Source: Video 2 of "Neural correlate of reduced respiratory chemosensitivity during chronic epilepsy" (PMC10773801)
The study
The authors inject kainic acid into the hippocampus of mice to induce status epilepticus and later chronic epilepsy, and image brainstem neurons that control breathing and circulation.

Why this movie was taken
It records the rostral ventrolateral medulla (RVLM, cardiovascular control) during induction of status epilepticus (0.3 µg kainic acid) in a freely behaving adult male C57BL/6J mouse. Neurons express GCaMP6s (synapsin promoter; brighter when calcium rises), seen through a 600 µm GRIN lens with a head-mounted miniscope, 10 frames/s. Right: motion-corrected greyscale image with small coloured ROIs on selected cell bodies. Upper left: four calcium traces, colours matching the ROIs. Lower left: EEG (white). The traces show the whole recording throughout; a vertical orange cursor marks the current moment, moving from about 800 to about 1000 on the axis (unit not printed, probably seconds). Recording began about 6 min after injection. Played at 8x. No scale bar.

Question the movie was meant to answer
What does the calcium activity of individual RVLM neurons do after hippocampal kainic acid, and how does it relate in time to the EEG?

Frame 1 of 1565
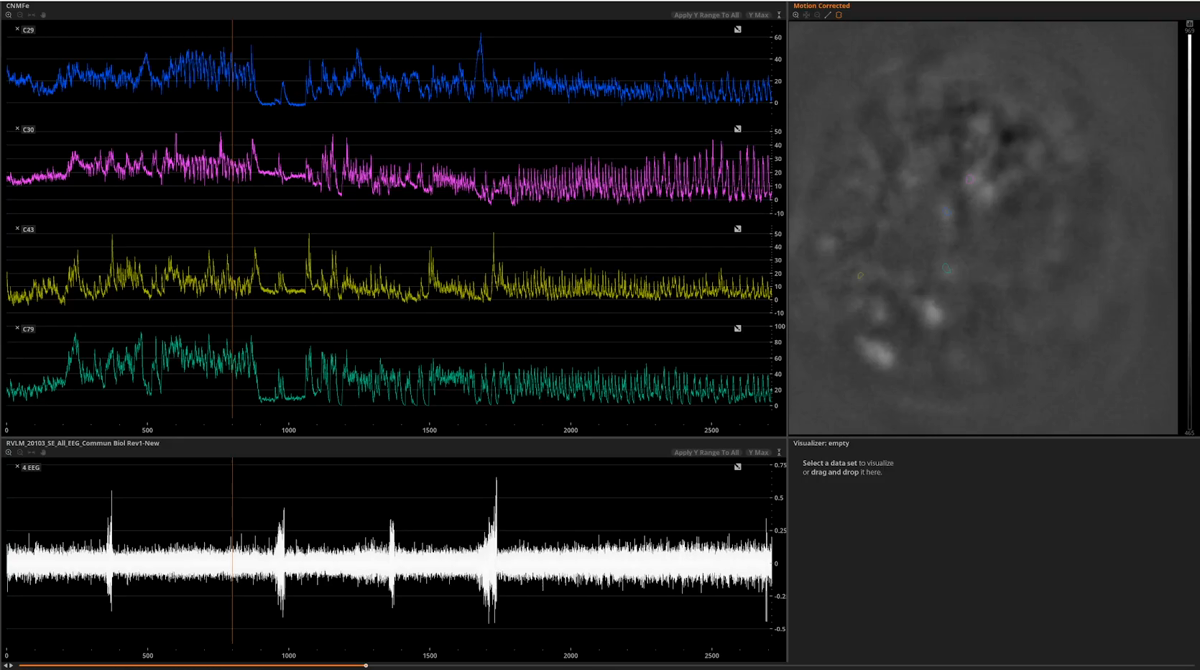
The rostral ventrolateral medulla helps set blood pressure: its presympathetic neurons, many of them C1 cells, excite sympathetic preganglionic neurons in the spinal cord, while baroreceptor signals restrain them through inhibition from the caudal ventrolateral medulla. The synapsin promoter labels neurons generally, so the outlined cells could be presympathetic neurons, local inhibitory neurons or neighbouring respiratory neurons. GCaMP6s reports their spiking indirectly and slowly, as rises in calcium.

Kainic acid activates kainate and AMPA receptors and makes hippocampal circuits, especially CA3, fire in synchrony. In rats, kainic acid in CA3 lowers baroreflex-mediated sympathetic vasomotor tone (PMC3307740). The experiment asks whether that forebrain drive reaches the medulla, probably through relays such as the hypothalamus, amygdala and periaqueductal grey, and whether medullary changes follow or precede seizures in the EEG.

At about 800, the system lies between two large EEG discharges, near 370 and 970, and the EEG is at low amplitude. The medullary neurons are nonetheless active: calcium in C79 and the top-trace cell, C29, fluctuates well above the low levels shown later, C30 is moderately raised, and C43 shows smaller transients. The full traces show calcium falling in all four cells between about 866 and 900, one after another, whereas the next EEG burst begins only near 951. Brainstem activity is therefore not simply mirroring cortical discharge.

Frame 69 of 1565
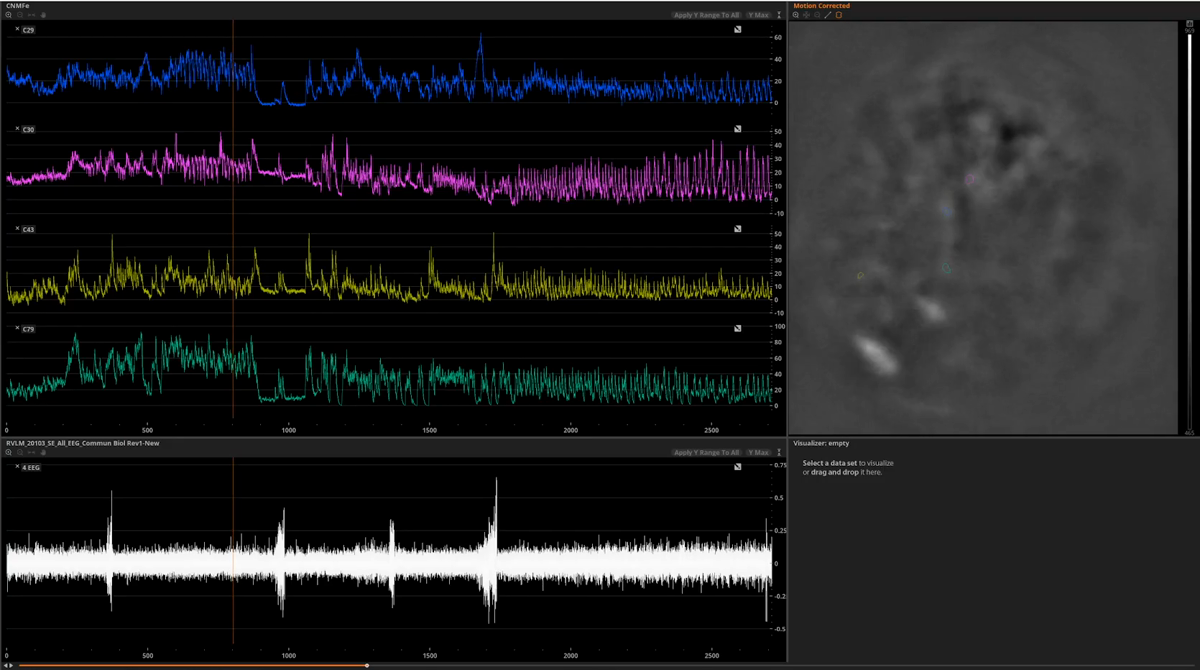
The medullary tissue is briefly displaced, so these brightness changes cannot be read as neurons changing their firing independently. In a single refresh of the image, which comes about every 1.6 s, the large elongated cell below the outlined group lengthens by about a quarter and brightens. At the same moment its neighbour, the smaller cell beside that one, the bright cell next to C30, C30 itself and a faint round cell above C43 all dim. The tissue does not move as one block: the dark, vessel-like lines above C43 shift one way while the elongated cell shifts the other. A tilt or stretch of the brainstem beneath the lens would do this, perhaps with a posture change or a deep breath.

Real calcium changes may be mixed in, but neither of the two brightest cells is outlined, so no displayed trace can separate them. The EEG stays at low amplitude and the four traced cells remain in their active phase, well above the quiet levels visible later in the traces.

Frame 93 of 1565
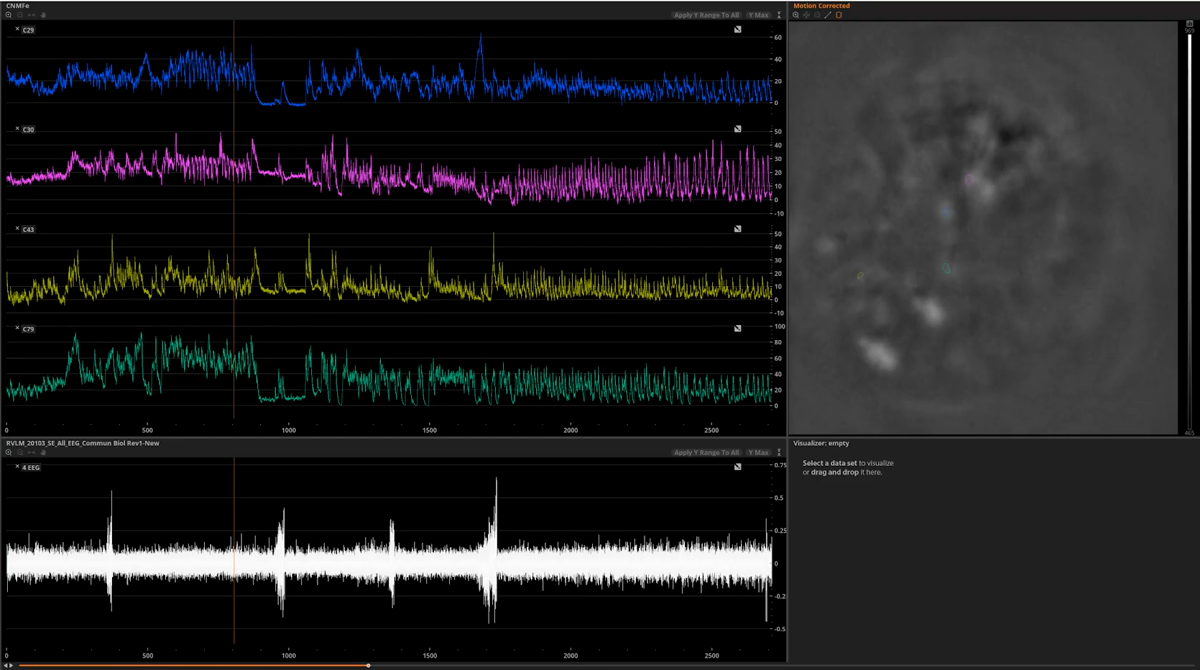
The medullary tissue settles back, and C29 probably gains calcium at the same time. Over about 4 s of recording the elongated cell shortens to its former shape while its neighbour, the smaller cell beside it, the cell next to C30 and the faint round cell above C43 all brighten. The vessel-like lines return to their earlier places, so recovery from displacement explains most of this group rise. C29 is the better candidate for real activity, because its trace also climbs clearly here. C79 and C43 change much less.

The EEG stays at low amplitude, so no cortical discharge accompanies the change. A short burst of excitatory input to C29, or release from inhibition, could produce its rise. Breathing cannot be excluded as the source of the movement: the image refreshes too slowly to follow single mouse breaths, so a breath-paced shift could appear as an occasional jump.

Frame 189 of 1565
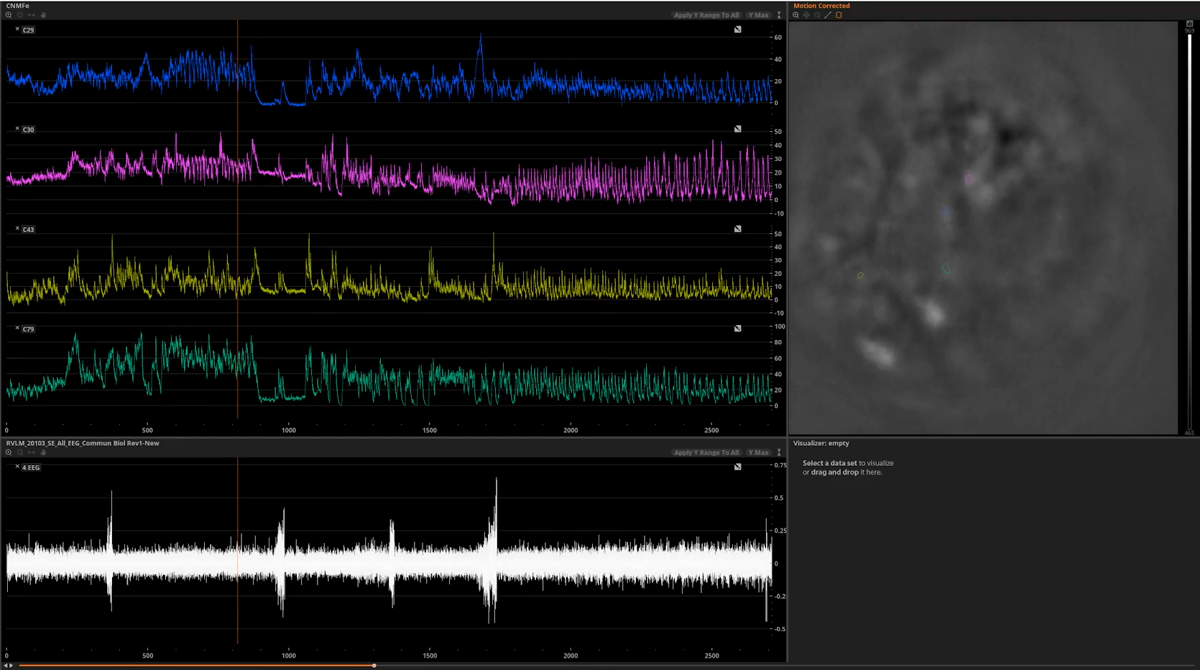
All four traced medullary neurons lose calcium together over the first several seconds of this 12 s interval, with no EEG discharge. C29 gives up what it had just gained and C30 declines with it, while C79 and C43 fall to a trough near 813. C79 and C43 then begin to recover, whereas C29 and C30 are still low at the end. In the tissue, C29 is bright early and clearly dimmer from about halfway, and the cell next to C30 also ends dimmer. The tissue keeps nearly the same position for most of this time, so displacement explains the decline poorly.

A shared excitatory input that fades, or shared inhibition that builds, would lower all four. The earlier recovery of C79 and C43 suggests that two pairs of cells follow somewhat different drives. This is one trough in a fluctuation already visible in the traces, so it need not be a lasting loss of activity.

Near the end the elongated cell's neighbour loses its side lobe as dark, vessel-like lines sharpen beside it, so a small focus shift probably begins there.

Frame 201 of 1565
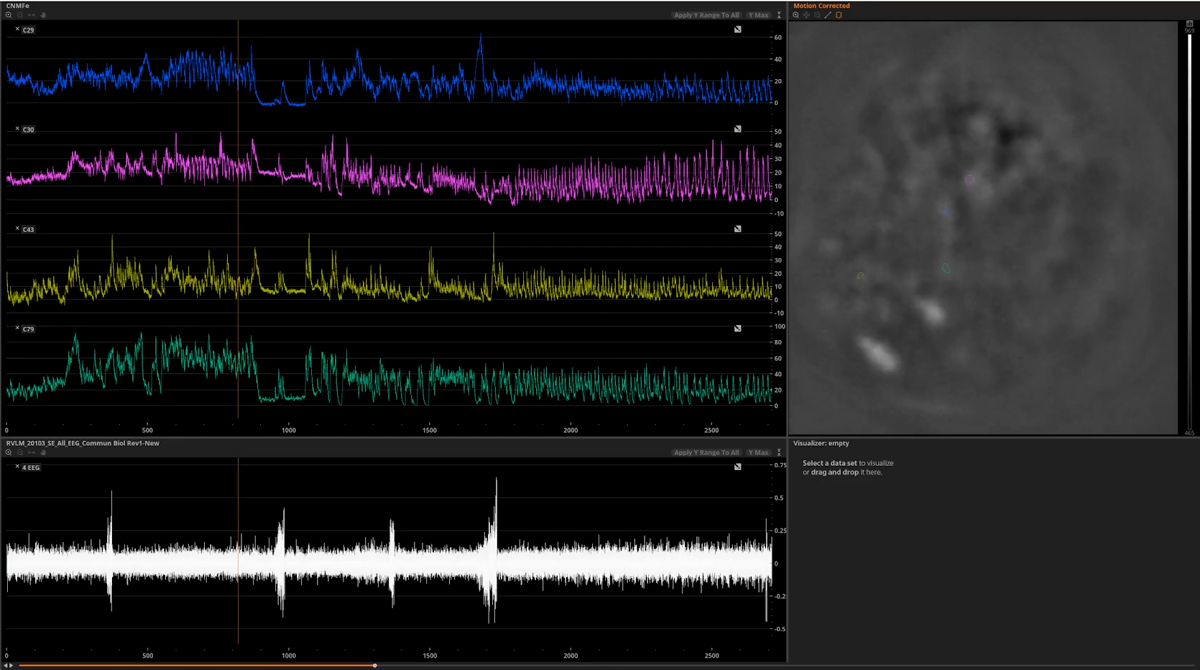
The medullary tissue is displaced again over about 1.5 s of recording, and with it comes the earlier pattern of opposite brightness changes. The large elongated neuron narrows and brightens while the cell next to C30, C30 itself and the faint round cell above C43 dim. The vessel-like lines above C43 shift in the same direction as before. The elongated cell's neighbour and C29 hardly change, so there is no consistent partnership between particular cells. A movement that returns to the same position fits this better than drive of opposite sign to neighbouring neurons.

The traces show a separate change that the image alone would hide: C79 and C43 are climbing out of their trough while C29 and C30 stay near their low. Calcium in the two pairs is therefore out of step, as expected if they receive partly different inputs. The EEG stays at low amplitude, so no large cortical discharge accompanies either event.

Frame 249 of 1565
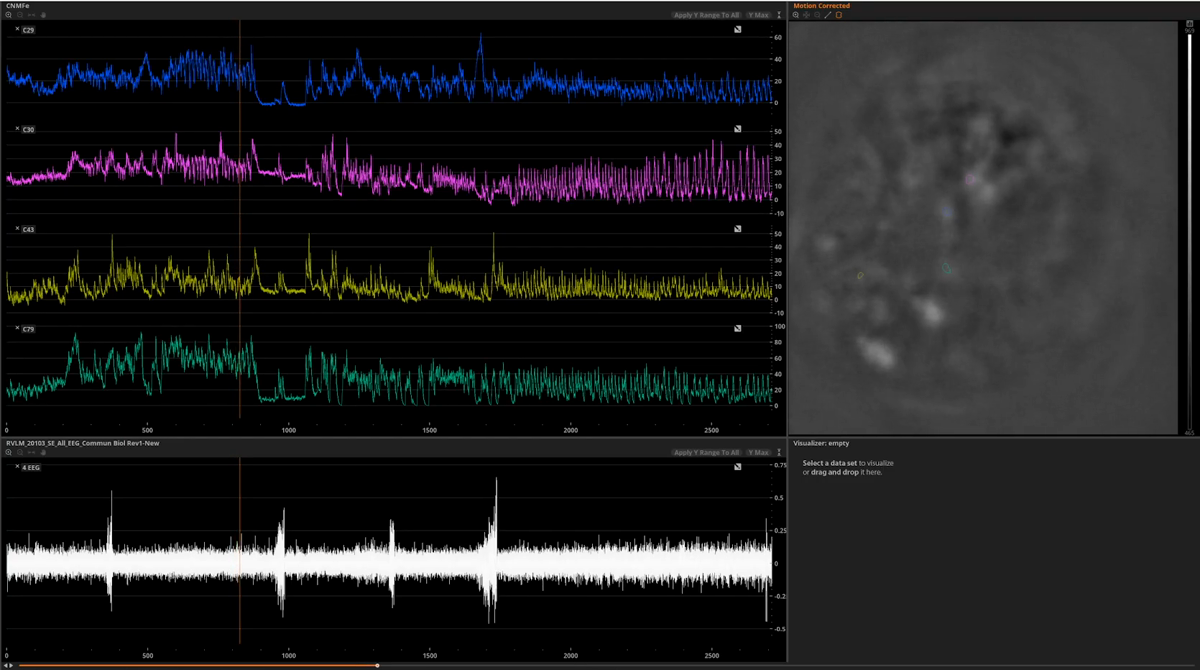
The medullary neurons pass through another crest of their slow fluctuation as the tissue settles back. The elongated neuron shortens and loses brightness while the cell next to C30 and the faint round cell above C43 brighten, mostly within about 2 s of recording. That part is again a return from displacement, because the vessel-like lines go back to their previous places too. C29 keeps brightening afterwards, while the tissue is nearly still, and its trace rises with that of C30 to a crest near 823. Calcium is therefore probably rising in these two cells.

C79 and C43, whose traces recovered earlier, are already falling by the end. The staggered crests suggest that these neurons share a slow input but do not receive it in identical timing. Presympathetic and respiratory-related neurons mixed in one field could differ in this way, although no cell here is identified. The EEG stays at low amplitude, so the fluctuation does not depend on large cortical discharges.

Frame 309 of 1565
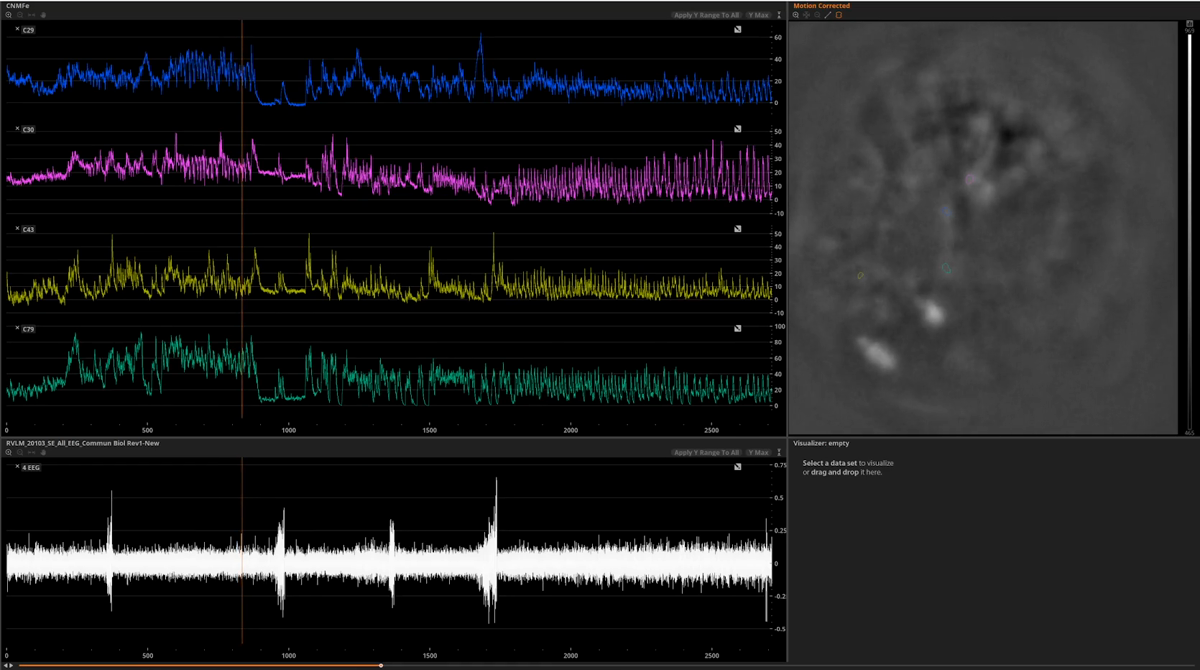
The bright neighbour of the large elongated neuron raises its calcium, probably because it receives more excitation, while C29 and C30 decline. The neighbour begins to brighten around 830 and gains most in the last 4 s or so. Most of that rise occurs before the tissue moves, so it is more likely calcium than displacement. Its core also becomes compact and round. The smaller cell beside it brightens first, near 828, and then fades, so the two are not driven together.

The traces show C79 falling early and then rebounding strongly near 835, while C29 and C30 sag and C43 stays low. The rebound of C79 as C29 and C30 dip repeats the mismatch seen in the previous trough, which supports partly different inputs to these cells. The EEG stays at low amplitude.

The elongated neuron lengthens and brightens and the round cell above C43 fades only near the end, as another displacement begins, so these two changes say little about firing.

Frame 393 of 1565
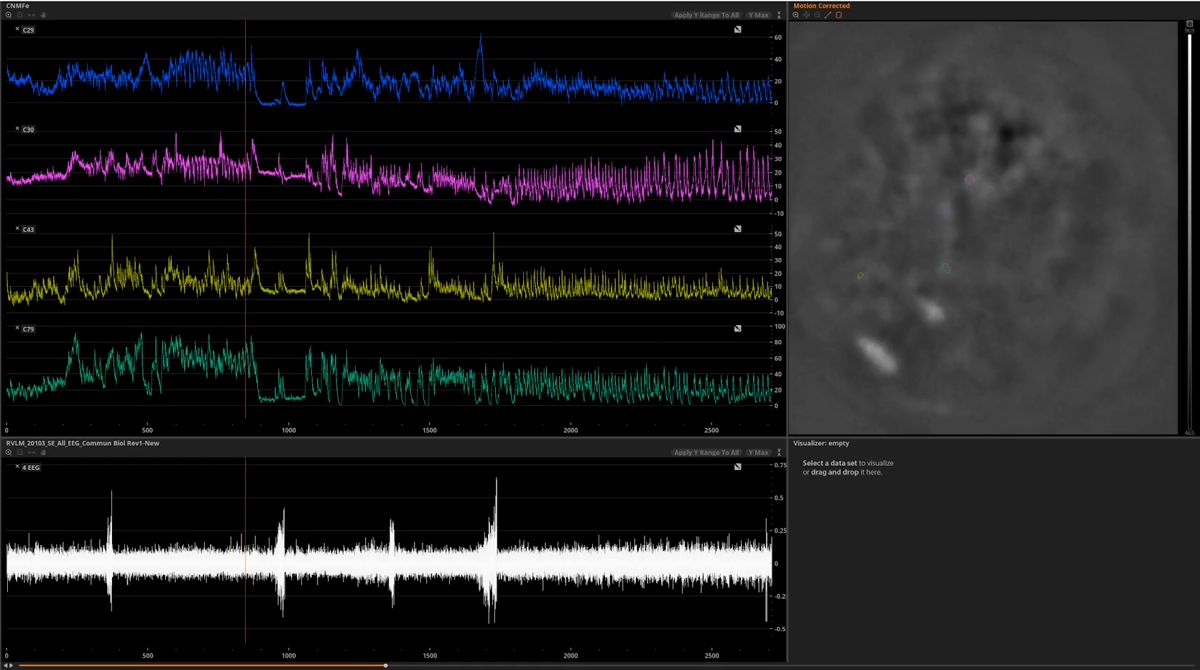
The medullary tissue undergoes two displacements about 10 s apart, so the opposing pattern recurs mainly because the tissue moves repeatedly to the same position. Each time, the elongated neuron lengthens and brightens while the cell next to C30, C30 itself and the round cell above C43 dim, and the vessel-like lines shift the same way. Between the two, everything returns for roughly 6 s. A repeated bodily act is a likely cause, such as a posture change, a swallow or a deeper breath, but the mouse is not in view.

Some neuronal change runs underneath. The elongated neuron's neighbour loses the calcium it had gained in steps across the whole interval, through both positions, so that rise was temporary. C79's trace falls from its recent peak, and C29 and C30 recover slightly and then dip again as the second displacement arrives. Because these dips coincide with movement, part of the slow rhythm in the traces may itself be a movement artefact. The EEG stays at low amplitude.

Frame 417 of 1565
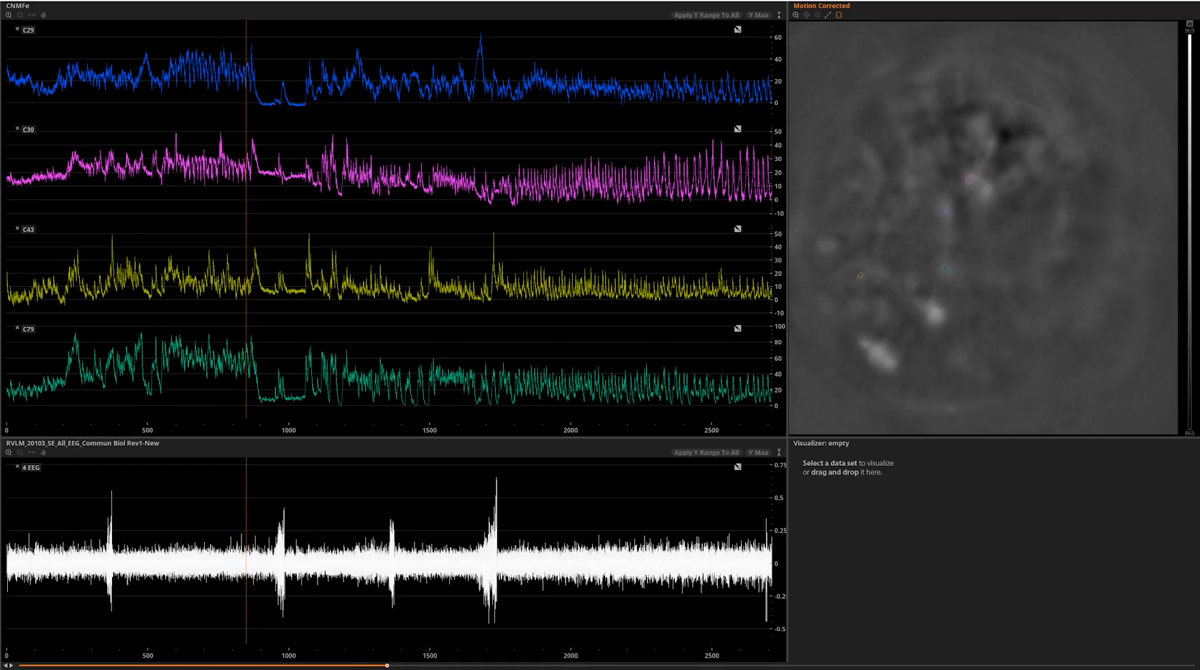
All four traced medullary neurons gain calcium together over about 3 s of recording, as the tissue returns to its usual position. The traces of C29, C30, C43 and C79 all climb at this point, C79 and C29 most steeply, and in the image C29 and the area around C79 brighten. A common excitatory input, or release from a common inhibition, would explain a rise shared by all four. The EEG stays at low amplitude, so a large cortical discharge is not its source.

Movement is mixed in. The elongated neuron shortens and dims while the cell next to C30, the round cell above C43 and the elongated neuron's neighbour brighten, mostly in one step as the tissue settles. For those unlabelled cells the return from displacement is explanation enough. C43 is less affected, because its outline hardly changed during the earlier displacements, so its rising trace is better evidence for a real increase.

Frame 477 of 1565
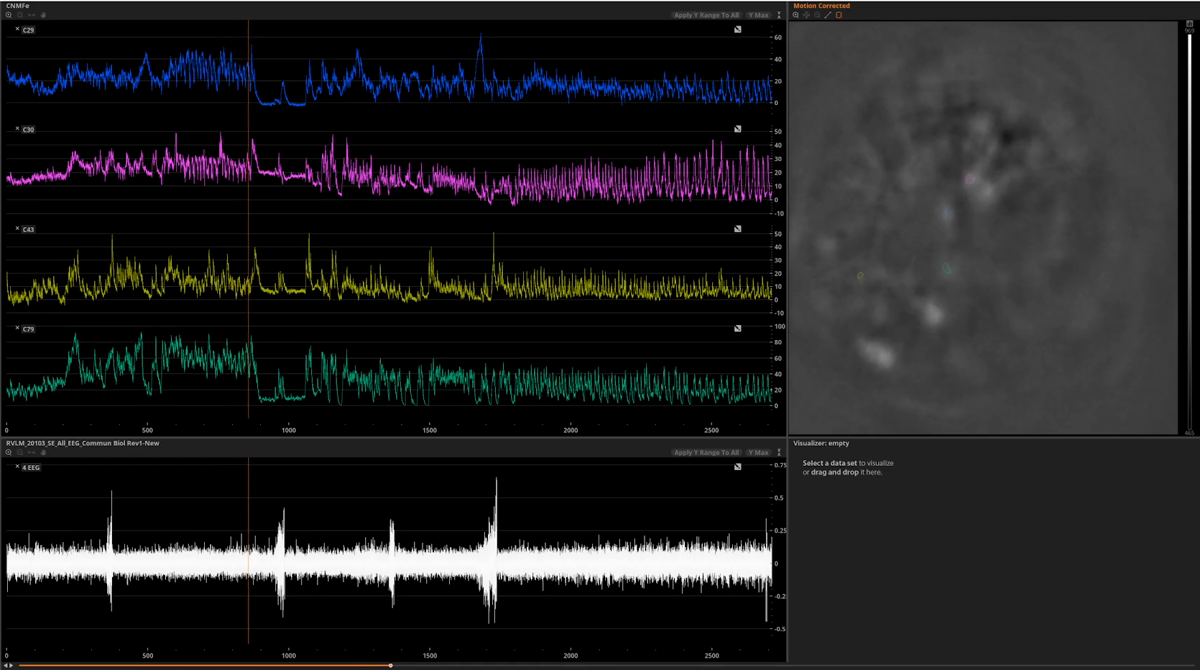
The traced medullary neurons pass their crest and begin to lose calcium over about 8 s, with the EEG still at low amplitude. C30 peaks near 851 and declines, C79 falls by about a third, and C43 also falls. C29 stays high longest and only starts down near the end. The tissue keeps nearly the same position throughout, so falling calcium is more likely than displacement. A shared input that weakens would produce this, with C29 following later than the others.

The unlabelled cells do not all follow. The round cell above C43 keeps the same brightness, and the smaller cell beside the elongated neuron's neighbour brightens and then fades. The neighbour holds steady and drops only at the end, while the elongated neuron dims slightly about halfway. There is thus no fixed opposition between the elongated neuron and its surroundings when the tissue is still, which suggests that the earlier opposition came mainly from movement.

